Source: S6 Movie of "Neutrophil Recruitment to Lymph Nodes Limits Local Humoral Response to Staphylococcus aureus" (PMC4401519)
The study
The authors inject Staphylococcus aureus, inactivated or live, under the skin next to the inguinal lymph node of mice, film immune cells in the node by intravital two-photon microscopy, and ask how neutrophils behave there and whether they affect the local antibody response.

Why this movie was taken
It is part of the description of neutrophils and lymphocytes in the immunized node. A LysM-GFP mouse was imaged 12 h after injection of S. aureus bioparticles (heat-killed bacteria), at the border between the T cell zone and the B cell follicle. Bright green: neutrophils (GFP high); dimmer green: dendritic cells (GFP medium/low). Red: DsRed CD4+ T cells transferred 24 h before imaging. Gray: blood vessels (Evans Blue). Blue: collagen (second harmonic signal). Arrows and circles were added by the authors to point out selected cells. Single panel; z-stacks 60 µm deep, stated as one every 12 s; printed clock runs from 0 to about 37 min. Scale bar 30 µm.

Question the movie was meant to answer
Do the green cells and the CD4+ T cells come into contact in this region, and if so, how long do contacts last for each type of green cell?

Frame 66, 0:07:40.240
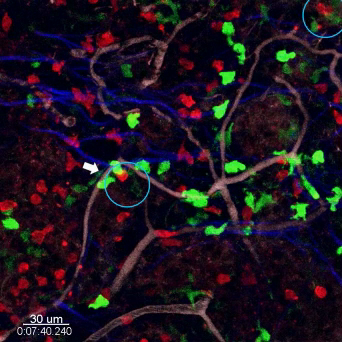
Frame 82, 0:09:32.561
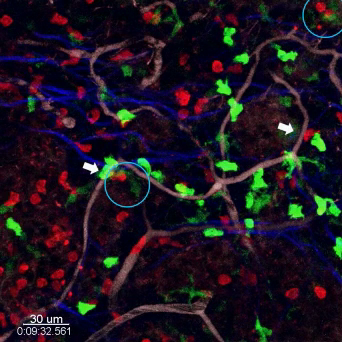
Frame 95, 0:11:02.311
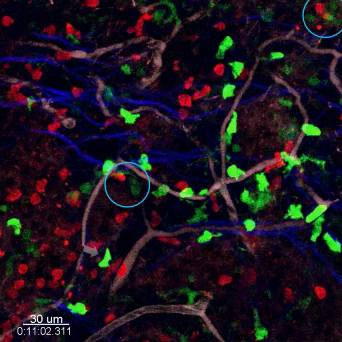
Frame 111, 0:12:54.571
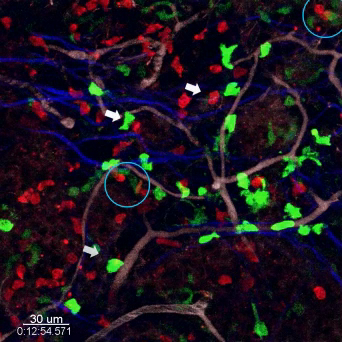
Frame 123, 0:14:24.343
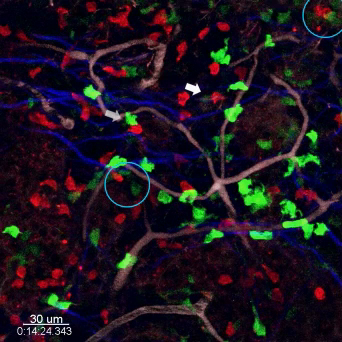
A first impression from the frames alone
Prolonged, reversible stall in one lymph node vessel, used as a crawling track and then apparently flushed. Seen: a smooth rod-shaped neutrophil fills this vessel for about 19 min, with pauses and reversals. The dye around it is smooth. At about 27:19 (near frame 233) it is gone and changing dark streaks fill the vessel, while a vessel lower in the node is streaked throughout. Known: streaks in a plasma dye usually mark moving red cells, and leukocytes can plug capillaries in other organs. Inference: this segment carried little or no red-cell flow and then reperfused, sweeping the neutrophil away. Intermittent perfusion in a draining node could control both cell entry and dye or antigen delivery. Caution: other capillaries change appearance at about the same time, so a depth shift may contribute.

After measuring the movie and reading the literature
White cells creep through a stalled node capillary
In one small vessel of one immunized mouse lymph node, no red-cell flow is visible for at least 27 minutes while a T cell, a neutrophil and three unlabelled dark bodies creep along it; flow then restarts within one 11-second step and the neutrophil is gone.

What cannot be tested comes first. There are no line scans, raw stacks, naive node or integrin blockade, so red-cell speed, cause and mechanism stay open. This is one vessel, one stall and one release in one mouse.

The event itself is real. I traced the vessel from the right edge round the bend into the wider stem, corrected drift and drew a kymograph. From the first stack to 27:08 the dye column is smooth, crossed only by slow oblique traces. From 27:19 to the end it is filled with stipple that changes every stack, as moving red cells would give. Stem texture rises from 0.06-0.10 to about 0.2; a lower vessel, streaked throughout, shows no step. The right segment is too noisy for that number to separate the two states.

Five traces cross the smooth lumen: two unlabelled ones, a CD4 T cell at 11 um/min, a rod-shaped neutrophil 17-18 um long, and a dark follower. The neutrophil enters at 9.5 min, pauses, reverses by 12 um, and is present at frame 232 but absent from 233. A focus change is unlikely: drift and image correlations at 232-233 are ordinary. I accept a prolonged stall and abrupt reperfusion. "Flushed" is inferred; no stack shows the cell leaving.

How the cells moved is less clear. Reversals, and a T cell that does not slow in the wider stem, favour crawling. Against this, the T cell and the dark leader speed up and slow together in all four shared windows, and all five traces go one way. Drift may contribute.

Nor is the cause settled. A leukocyte is present throughout, and flow returns as the rod vanishes. Yet upstream segments brighten 30-45 s earlier, the stall predates the neutrophil, and the inverted skin-flip preparation under isoflurane could slow flow.

In other movies, slow rod-shaped neutrophils in thin vessels or tracks appear in 2 of 5 (S1, S3); a stall with restart in 0 of 5, where contrast is poor.

The paper mentions rolling, adhesion and arrest in capillaries and marks thin-vessel neutrophils in Fig 2C; the passages and figures read contain no stalled flow. The nearest paper, PMC4192594, reports neutrophils crawling in and occluding skin capillaries near S. aureus. Left as new are the organ, the T cell in the same vessel, and one restart on film. Line scans with integrin blockade in naive and immunized nodes would decide cause.

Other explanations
1. Slow residual plasma drift carries the cells, alone or with crawling (about 0.4). For: 4 of 4 shared windows co-vary, similar speeds, 5 of 5 in one direction. Against: no T cell slowing in the wider stem; neutrophil reversals, although no second cell could be tracked at that moment, so oscillating drift is not excluded.
2. Stall set by the preparation (skin flip, inverted stage, isoflurane) or by upstream tone, cells only passengers (about 0.45). For: smooth at frame 1, upstream brightening before release, other smooth capillaries in the field. Against: streaked vessels nearby throughout; no clear lumen dilation at release in this segment.
3. Depth shift removes the neutrophil (about 0.05). For: shifts occur (frame 217), some capillaries change near 26.4-26.8 min. Against: ordinary metrics at 232-233, lumen in place, stipple lasting 10 min.
4. Cells outside along the wall (about 0.05). Against: rod matches the lumen, dark dye exclusion, cells follow the bend.
5. Fast smooth flow before 27 min (about 0.03). Against: slow cells in the lumen.
Rivals 1 and 2 are not exclusive.

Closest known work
Nearest, opened in passages: PMC4192594, neutrophil crawling in capillaries in S. aureus skin infection of mice. Same: deformed neutrophils crawling in capillaries, about 35-40% of capillaries occluded, beta2 and alpha4 integrin blockade reduces it. Different: skin around a live focus; perfusion scored by dye injection. Left as new: the organ (a draining node, inactivated bacteria), a CD4 T cell and unlabelled bodies in the same stalled vessel, and one restart caught on film.
Not opened, abstracts only: PMC7303150, PMC11710454, PMC11710767 (neutrophil stalls in brain capillaries); PMC5821889 (CD4 T cells migrating in glomerular capillaries); PMC11537984 (pericyte constriction and trapping of immune cells).
Six searches returned no lymph-node capillary stall paper; absence is limited to openly licensed titles and abstracts.

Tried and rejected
Depth, drift and splice checks: repeats are playback duplicates; nothing anomalous at 232-233. My first reading that drift was disfavoured was too strong: the speeds in a check co-vary between the T cell and the dark leader, so crawling is lowered from 0.85 to 0.6. The nine-segment frame-difference score was too masked to use beyond the stem. The first control-capillary path jumped between vessels and was discarded. Flow maps of S1, S4, S5 lacked contrast for thin capillaries.

